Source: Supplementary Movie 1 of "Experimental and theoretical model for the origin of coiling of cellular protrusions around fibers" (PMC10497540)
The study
The authors combine a physical model of an adhesive membrane with live 3D imaging to study how the protrusions that cells extend along thin fibres behave, and how fibre geometry affects this.

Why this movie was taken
It is one of the introductory examples of living cells on suspended artificial fibres. A mouse muscle myoblast (C2C12) sits on a single polystyrene fibre (200 nm diameter in the matching figure), with protrusions extended along it. Magenta is GFP-labelled actin (the methods describe a LifeAct-GFP construct); cyan is rhodamine fibronectin coating the fibre. No drug treatment is mentioned. Images come from dual-view light-sheet microscopy (diSPIM) at 37 °C, with two views fused into one volume and shown as a single rendered or projected panel. There are 120 frames; the printed clock runs from 00:00 to 04:57, most likely minutes:seconds (about 2.5 s per frame). Scale bar 10 µm. The movie's own caption gives no details, so the match to the figure is inferred.

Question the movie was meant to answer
How do the edges of the cell's protrusions change shape and move relative to the fibre over time?

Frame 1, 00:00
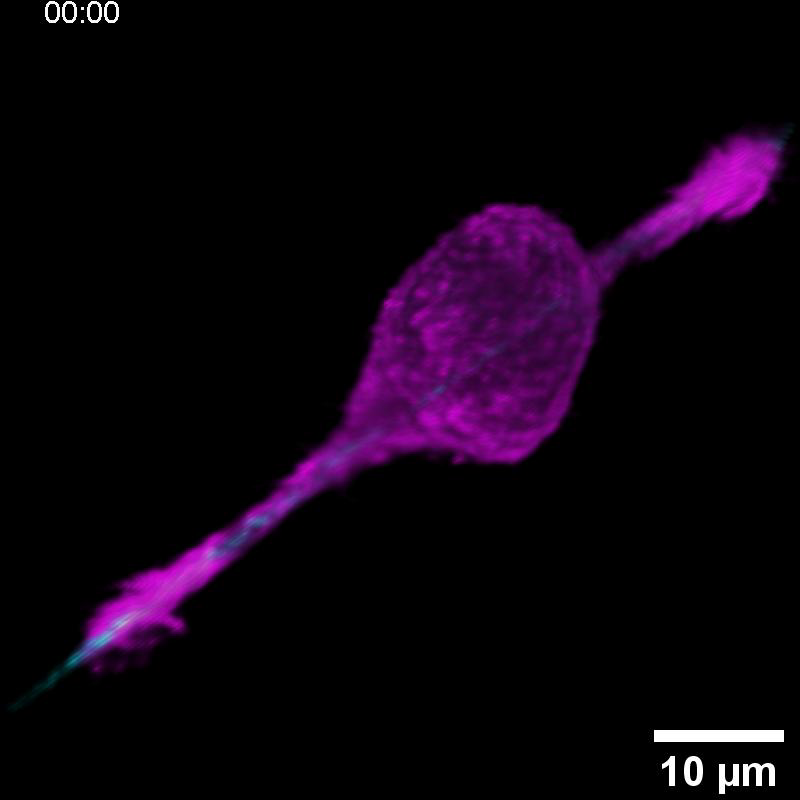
This C2C12 myoblast has only one adhesive support, a fibronectin-coated fibre far thinner than the cell, so it has become bipolar: a rounded body about 16 by 20 µm with two opposed protrusions, one roughly 25 µm long and the other about 17 µm. Integrins normally bind fibronectin and link it to actin. Polymerisation at the leading edge pushes the membrane outward, while myosin contraction and membrane tension pull it back. On a fibre, the membrane must also bend sharply around the cylinder to gain adhesion, and the movie tests how the protrusion edges manage this over time.

Right now both ends look like active leading edges. LifeAct, which reports filamentous actin, is brightest in the widened tips and weaker in the slender shafts, so filaments are probably concentrated where the membrane is being pushed out. The tips have ragged, fin-like margins standing off the fibre, and the longer protrusion carries a side flap, so part of each edge is not held against the fibre. Bare fibronectin continues past the longer protrusion's tip, leaving it room to advance. In the body, actin forms a patchy cortex around a dimmer interior, probably including the nucleus. One frame cannot show whether either edge is advancing, retracting or turning around the fibre.

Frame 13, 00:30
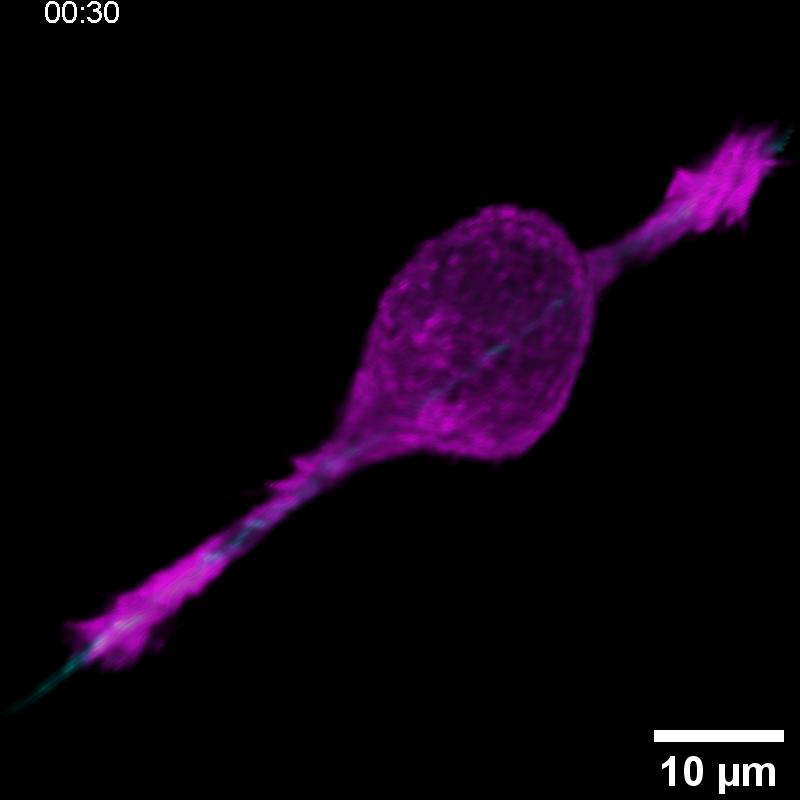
The myoblast is remodelling the edges of both protrusions without clearly advancing along the fibre. On the longer protrusion, the dense side barb is drawn in or folds against the shaft within about 20 s, though a thin fringe stays on that flank. By 00:30 a new pointed fin stands on the other side of the tip, so free membrane now projects from both flanks. That turnover, in seconds, fits fast actin assembly in one sector as it disassembles or is pulled back in another.

The shorter protrusion's compact tip opens from about 00:15 into a jagged fan. Its F-actin resolves into ridges tilted to the fibre axis, some ending in marginal spikes; these are probably actin bundles or membrane folds. Tilted folds could belong to a sheet turning around the fibre, but ruffling in place would look similar in this projection.

Small fins also rise from the longer shaft near the body, so edge activity is not confined to the tips. The cell body holds its position while its cortical actin patches rearrange.

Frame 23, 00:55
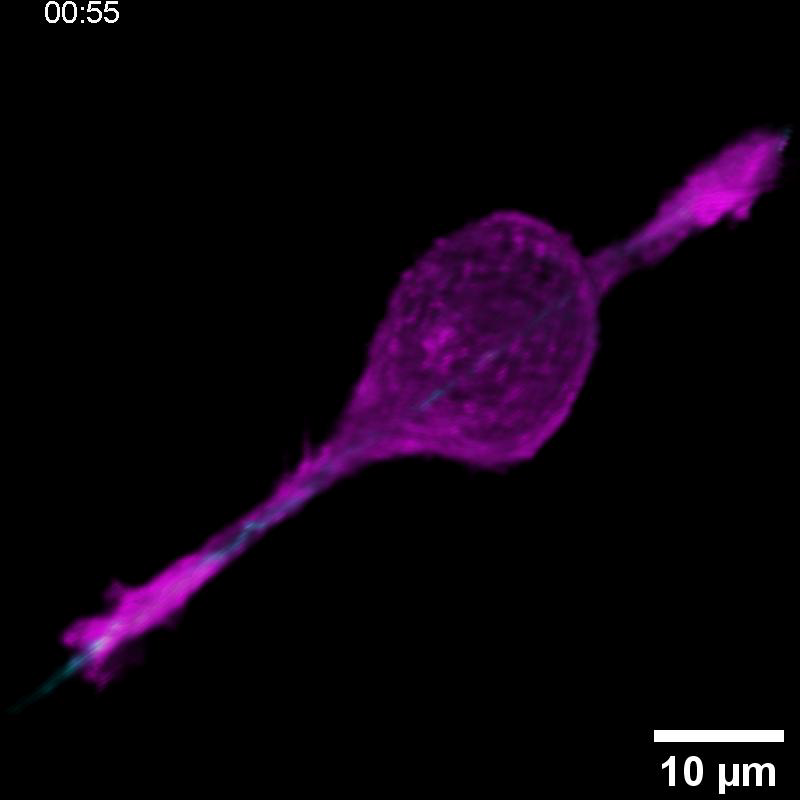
The myoblast is folding in or withdrawing the fan on its shorter protrusion while keeping that end extended along the fibre. The rear barb blunts by about 00:42, and the spiky fan then becomes a smoother, narrower club by 00:50 to 00:55. Its tilted F-actin ridges merge into a denser band along one flank, leaving the forward part dimmer. The ridges cannot be followed around the fibre here. In the study's end-on companion movie of what is evidently this tip (same clock, matching outline), free membrane hanging from one side moves roughly 50 to 60° around the fibre over these seconds, partly by swinging and partly by a spike growing on its leading side. The sheet is therefore probably curling closer as it turns, rather than only being pulled back.

The longer protrusion does the reverse: its tip narrows around 00:42 to 00:47, then puts out new lobes on both sides of the fibre by 00:55, one of them faint and probably thin. The two tips therefore cycle out of step, implying local control of actin. Near the body, the small fins give way to slender, filopodium-like spikes. Both ends creep forward by no more than about 0.5 µm.

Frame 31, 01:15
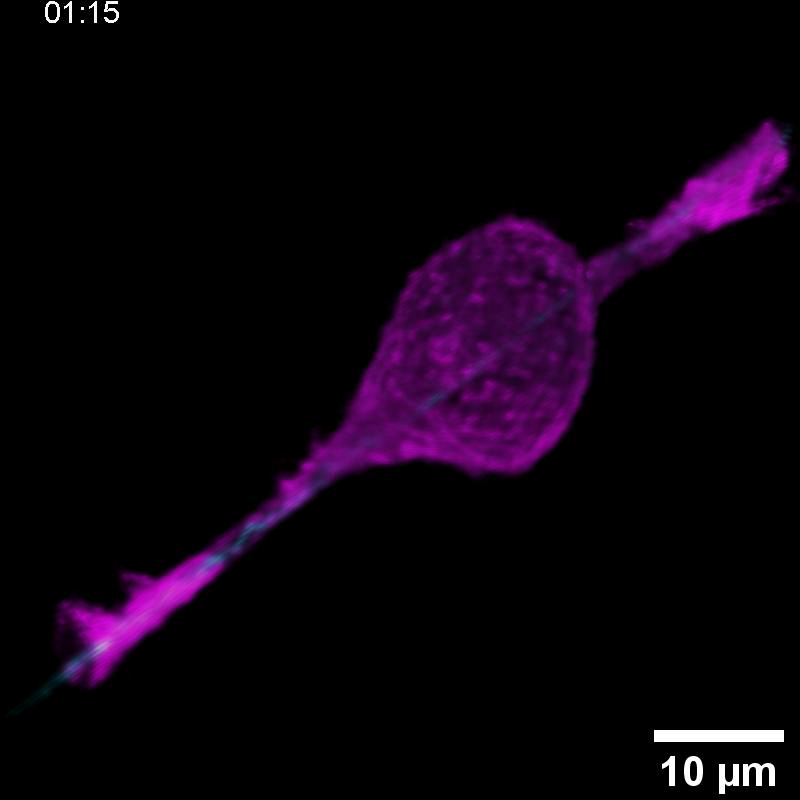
The myoblast now reopens both leading edges together, so the out-of-step cycling I inferred earlier is not a fixed alternation; local timing at each tip fits better. From about 01:02 the shorter protrusion's smooth club sharpens along one flank. By 01:15 it is a forked fan, with a raised corner, an F-actin-rich front rim and a thin spike running forward beside the fibre. In the end-on companion view the membrane that was turning around the fibre goes about 30 to 40° further, to nearly a quarter turn from its place at 00:30, and there forms a spike standing off one flank. Turning and renewed actin assembly therefore probably both contribute to the fork.

The longer protrusion first draws in its rear side lobe by about 01:05. It then spreads the front into a sheet roughly 6 µm across, set crosswise to the fibre, and a new spike forms behind it. The sheet's outer part is faint, probably thin membrane not held against the fibre. As the sheet opens, its front also covers about 1 µm of previously bare fibronectin, the first clear forward step, while the shorter end barely extends. Sideways spreading and advance can therefore go together.

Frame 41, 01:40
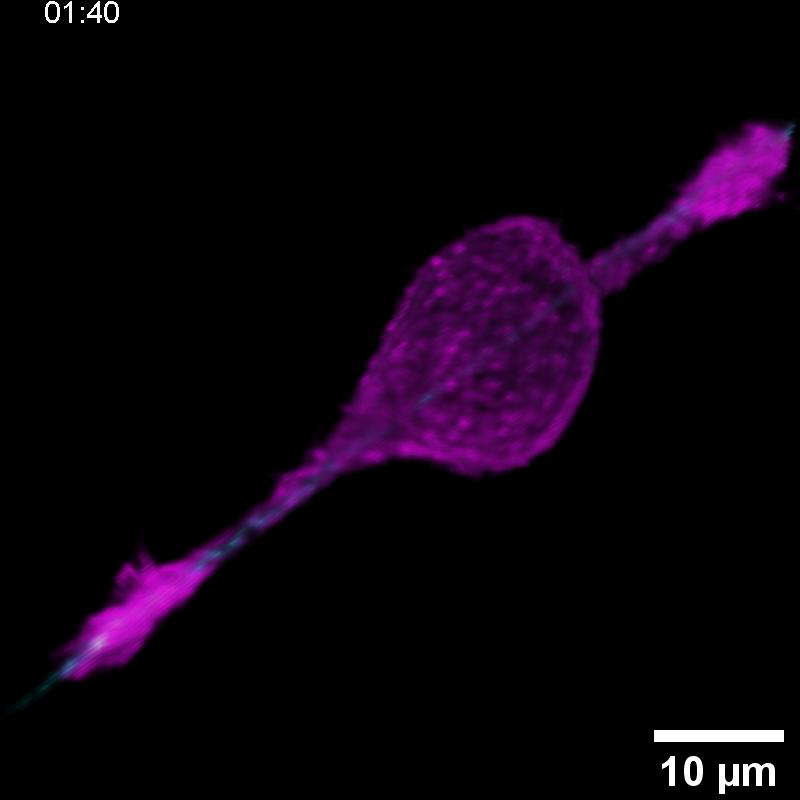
The myoblast collapses the broad front sheet on its longer protrusion while building edge structures just behind it. The crosswise sheet shrinks over 15 to 20 s, mostly by about 01:32, and the front is a tapered cone by 01:40. The tip nevertheless edges forward by about 0.5 µm, so losing the sheet is not a retraction. From 01:20 a flap emerges on the opposite side and persists. Behind the front, a broad spike swings more upright by 01:22 and thins into a filopodium-like projection, probably a bundle of actin filaments. By 01:35 a small knob appears beside it, and by 01:40 the pair looks like a curled rim. In the study's oblique end view of this tip it is a ring-like rim standing on one flank, which suggests a ruffle or buckled spike curling on itself more than a fold wound around the fibre.

The shorter protrusion closes its fork and shortens its spike by 01:27, then swells into a club with F-actin throughout. Its front has crept about 1 µm along the fibre since the start.

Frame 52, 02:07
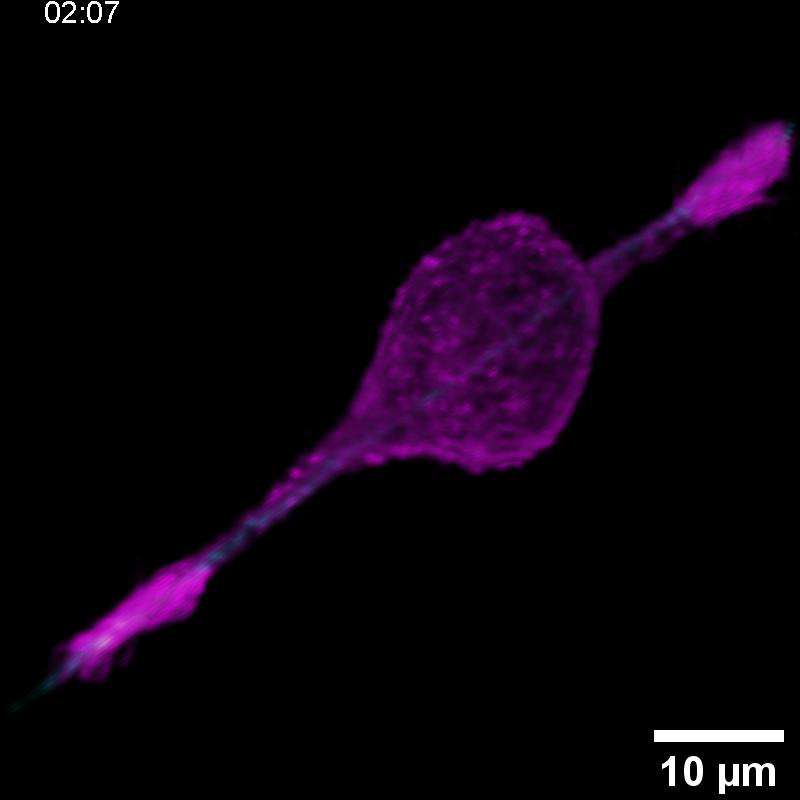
The myoblast clears the free membrane from one flank of its longer protrusion while edge structures already present on the opposite flank are reworked. The curled rim behind the front flattens toward the shaft by 01:45, is reduced to a spike and a low fringe by 01:50, and is essentially gone by 02:02. On the other side, a shoulder persists where the swollen tip meets the shaft, while the forward flap breaks into slender, hanging projections from about 01:57. This could be read as a fold passing around the fibre. However, the two flanks overlapped in time, and in the oblique end view of this tip the rim flattens on its own flank while a spike rises separately on another side. Local loss and separate assembly are therefore the more likely reading. The curled rim lasted well under a minute, and the front again gains about 0.5 µm.

The shorter protrusion draws its margin into a smoother spindle, leaving one thin barb, so it probably holds less free membrane now. Along the longer shaft, the fin near the body gives way to a row of small F-actin-rich bumps, probably remnants of collapsed ruffles.

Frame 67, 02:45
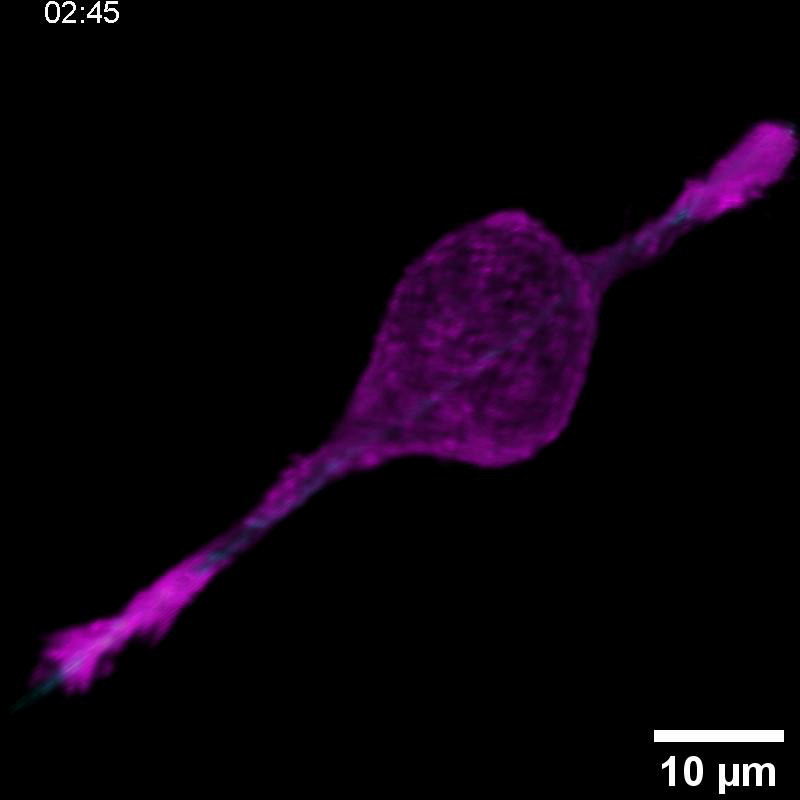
The myoblast rebuilds the front of its longer protrusion into an F-actin-rich fan and reaches further along the fibre. The front gains roughly 1 to 1.5 µm over these 38 s, continuing the stepwise advance of the previous minute and a little faster than before. New polymerisation ahead of recently formed adhesions probably drives it. From about 02:25 the fan opens on both flanks, with spikes on its margin. Edges on both sides at once favour independent actin assembly over one fold rotating around the fibre, though a coiled sheet seen in projection could also look two-sided.

The rear shoulder sharpens into a barb around 02:25 to 02:32, then collapses by 02:45, while a spiky fringe appears a few micrometres ahead. A waist now separates the fan from the older swelling, so membrane and actin may be shifting forward.

The shorter protrusion loses its thin barb and narrows, but its rear margin becomes ragged. Small ruffles re-form on the longer shaft near the body.

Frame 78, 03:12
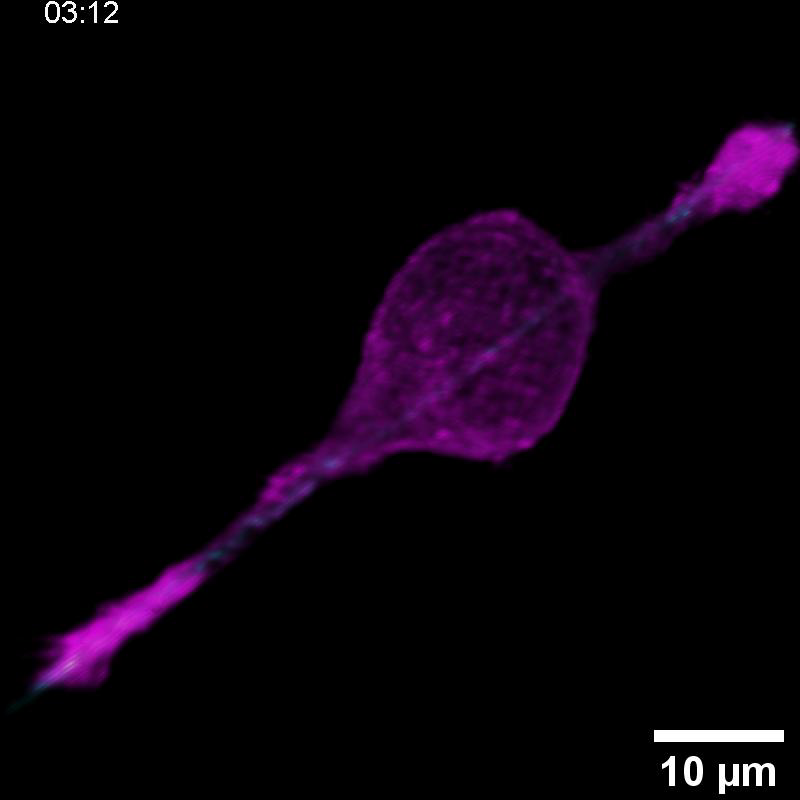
The myoblast gathers the sheet of its shorter protrusion into a compact bulb while folding in the fan on the longer one. At the shorter end, the F-actin-rich swelling widens from roughly 4 to 5-6 µm, mostly after about 02:55. Its rear boundary shifts 1 to 2 µm outward, leaving a thinner shaft with a small ruffle behind. Membrane and actin have therefore probably been drawn toward the tip, with new polymerisation adding width. A coiled sheet loosening from the fibre could look similar. The tip has now reached the edge of the imaged field, which hides any further extension.

The longer protrusion loses its rear fringe by about 02:55 and narrows into a nearly continuous F-actin spindle by 03:00, filling the earlier waist. By 03:12 its front has a smooth lobe on one flank and fine, probably filopodial spikes on the other. The front gains a further 0.5 µm or so while the fan folds in, so the fan's collapse is not a retraction; adhesion to fibronectin probably anchors the ground already won. Neither edge shows a traceable turn around the fibre.

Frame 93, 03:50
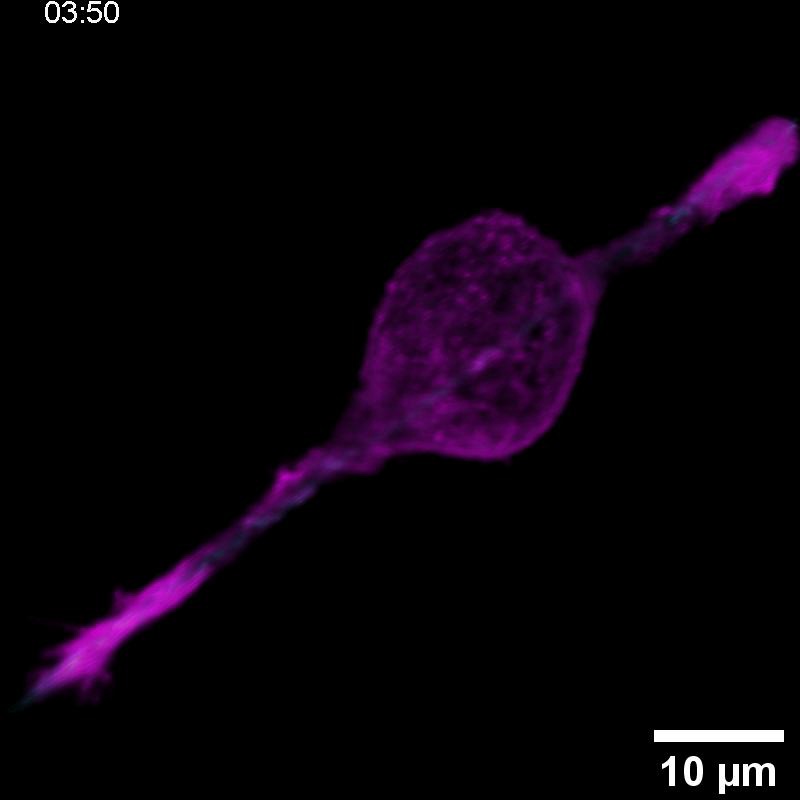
The myoblast is drawing the bulb on its shorter protrusion back into a slender, F-actin-rich cone. A dim, rimmed spot appears in the bulb at about 03:20 to 03:25, possibly the mouth of a folded sheet. A shoulder then persists on one flank while the bulb narrows, and by 03:50 it is about 4.5 µm wide and its actin reaches about 1 µm further back toward the body. The small ruffle behind it shifts nearly 2 µm the same way, roughly 3 µm/min. This could be retrograde actin flow carrying the fold rearward, or ruffles re-forming successively. Length gained as width is lost suggests the sheet is wrapping closer to the fibre, but no turn around it can be traced in this projection.

The longer protrusion keeps its ground and adds about 0.5 µm. Its smooth lobe breaks into a knob at 03:30 and then a fringe, while a barb and a long, thin, probably filopodial spike form on the other flank. With both flanks active, independent local actin assembly remains as plausible as one rotating fold.

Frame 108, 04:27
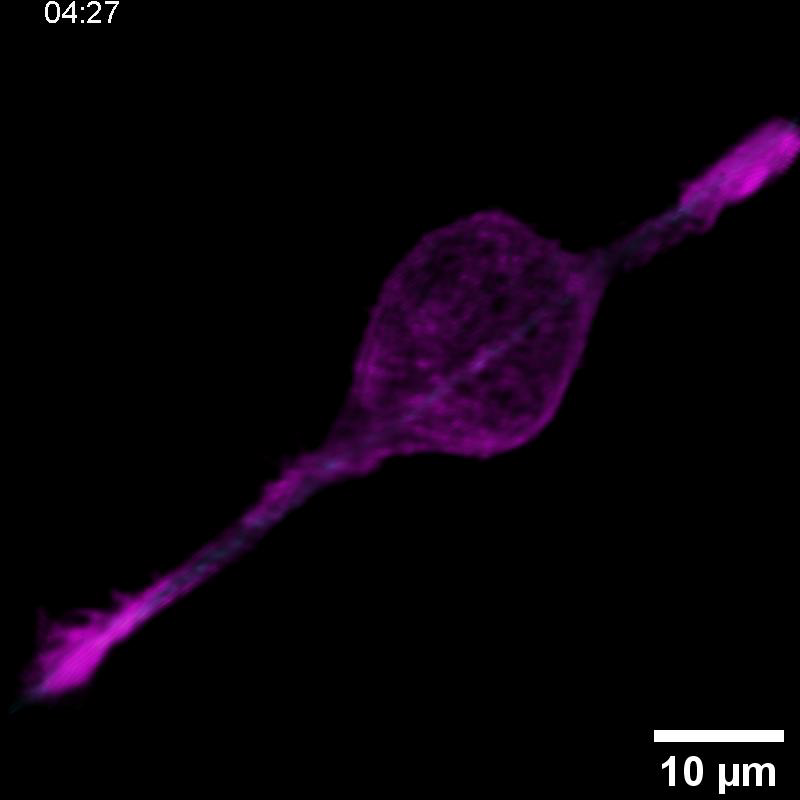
The myoblast gathers the free membrane of its longer protrusion mostly onto one flank. By about 04:02 the hanging fringe on the other flank forms a single barb, which shrinks by 04:10 and merges into the shaft by 04:15. The opposite flank, already fringed, opens by 04:27 into a spiky fan with curved F-actin ribs. The timing and arched ribs could fit a sheet curling around the fibre. In the study's oblique end view of this tip, however, membrane stands off both sides of the fibre while the fan opens, until about 04:25, so retraction on one flank with separate polymerisation on the other is at least as likely.

F-actin thins in the rear few micrometres of the swelling while staying dense at the front, so disassembly there probably feeds new assembly ahead. The tip presses forward by about 0.7 µm until roughly 04:07, then gives much of this back as the fan opens. Near the body, the fin flattens into a rough sleeve.

The shorter protrusion smooths its shoulder and becomes a compact, F-actin-rich cylinder with a small lobe at its rear, probably as its sheet folds closer to the fibre.

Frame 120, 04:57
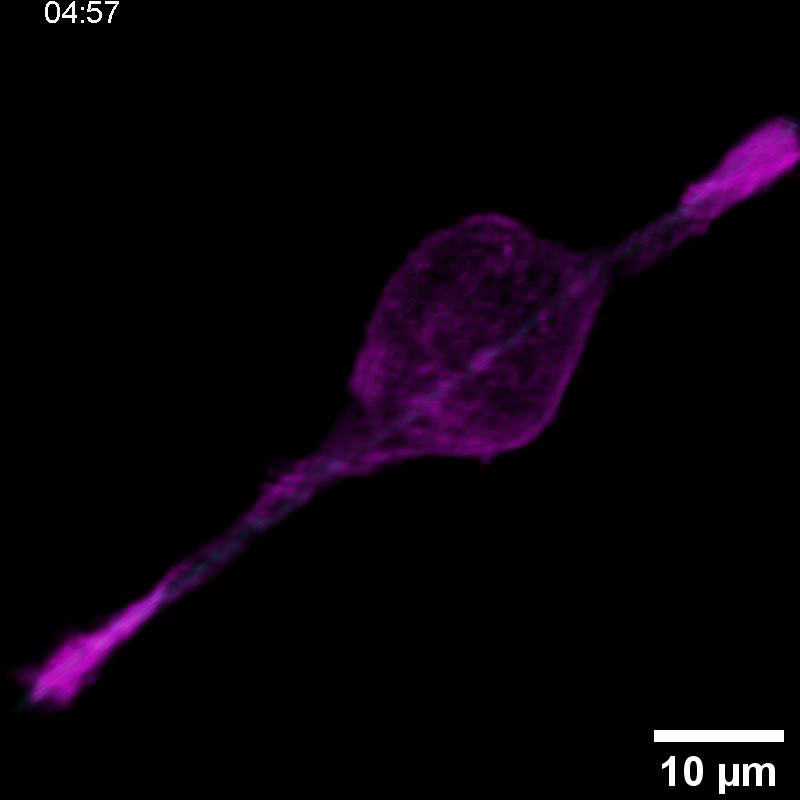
The myoblast collapses the spiky fan on its longer protrusion into a compact, F-actin-rich club. The fan stood about 4 µm off the fibre shortly before 04:27. Its ribs merge by 04:37, leaving a pointed shoulder at 04:42 that flattens by about 04:52. A short lobe appears on the opposite flank at the front from 04:42, making the tip nearly symmetrical. This partial exchange again fits a sheet curling around the fibre, but actin loss on one flank with fresh assembly on the other could look the same.

Behind the tip, the side spikes disappear and F-actin narrows to a dense cord with a dimmer shaft behind it, probably through bundling and local disassembly. The front edges ahead by about 0.5 µm as the fan folds in.

The shorter protrusion tapers more smoothly toward the body; its front lies at the edge of the imaged field, so its reach cannot be judged. Over five minutes, both edges repeatedly spread, fold and re-form within tens of seconds, while the longer tip works its way about 5 µm along the fibre, roughly 1 µm/min. In this projection a turn around the fibre is suggested rather than demonstrated.

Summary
A C2C12 myoblast on one thin fibronectin-coated fibre has a rounded body and two opposed protrusions. Integrins normally link fibronectin to actin; polymerisation extends the edges, while contraction and membrane tension fold or withdraw them. LifeAct shows F-actin concentrated in both tips throughout.

The longer tip repeatedly raised fins and sheets, including a crosswise sheet at 01:15 and a spiky fan at 04:27, and lost each within tens of seconds. Beneath this turnover its front kept advancing. It was still until about 00:45, then covered about 2 µm by 02:07 and about 5 µm by 04:57, near 1 µm/min, with brief pauses and small slips. Marks along the fibre stayed in place, so this is movement of the cell. The tip ended as a compact club.

The shorter tip alternated between fan, fork, bulb and cone. Its front crept forward by 1 to 2 µm before it reached the edge of the field at about 03:00. The body moved less than 1 µm, so the protrusions were more dynamic than the cell as a whole.

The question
Largely answered for shape and advance, partly for turning. The edges spread away from the fibre as fins, fans and spikes, then fold or withdraw toward it within tens of seconds (01:15 against 02:07; 04:27 against 04:57). Collapse of a sheet is not a retraction: the longer front kept or gained ground as each one folded in. This projection alone cannot show a fold passing behind the fibre. The study's end-on movie of what is evidently the shorter tip shows free membrane shifting nearly a quarter turn around the fibre between about 00:30 and 01:15. It then stays there for a minute and drifts partly back, so turning is real but partial and not a steady rotation. At the longer tip, the apparent exchanges of flank (01:40 to 02:07; 04:02 to 04:27) overlap in time, and an oblique end view shows membrane on several sides at once; separate assembly and loss explain them at least as well. On other suspended fibres, actin ruffles have been seen to spiral about the fibre axis at about 6.6 µm/min and to buckle into free filaments (PMC7374753).

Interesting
1. The longer protrusion's F-actin-rich zone advances unevenly. Its front moves outward almost throughout, so the zone lengthens from about 11 to 15 µm by 03:50; only then does its rear boundary follow, by 2 to 3 µm. This could be assembly ahead with delayed disassembly behind. Movement is fairly certain, mechanism is not. Test with photoactivatable actin and Arp2/3 or cofilin inhibition.

2. A compact F-actin spot builds along the fibre line within the body from about 03:00; it reaches about twice the signal of the surrounding cortex by 03:50 and persists to the end. It is not evident at 00:00. It could be an adhesion or an actin patch on membrane bent around the fibre. Moderately sure it is real; depth is uncertain. Test with paxillin, clathrin and membrane markers in 3D.

3. The body's junction with the shorter protrusion changes from an abrupt shoulder (00:00) to a cone (04:57), possibly because that protrusion pulls harder or the cortex softens. The shape change is clear, the cause speculative. Test with fibre-deflection force measurements, laser cutting of the protrusion and myosin II inhibition.

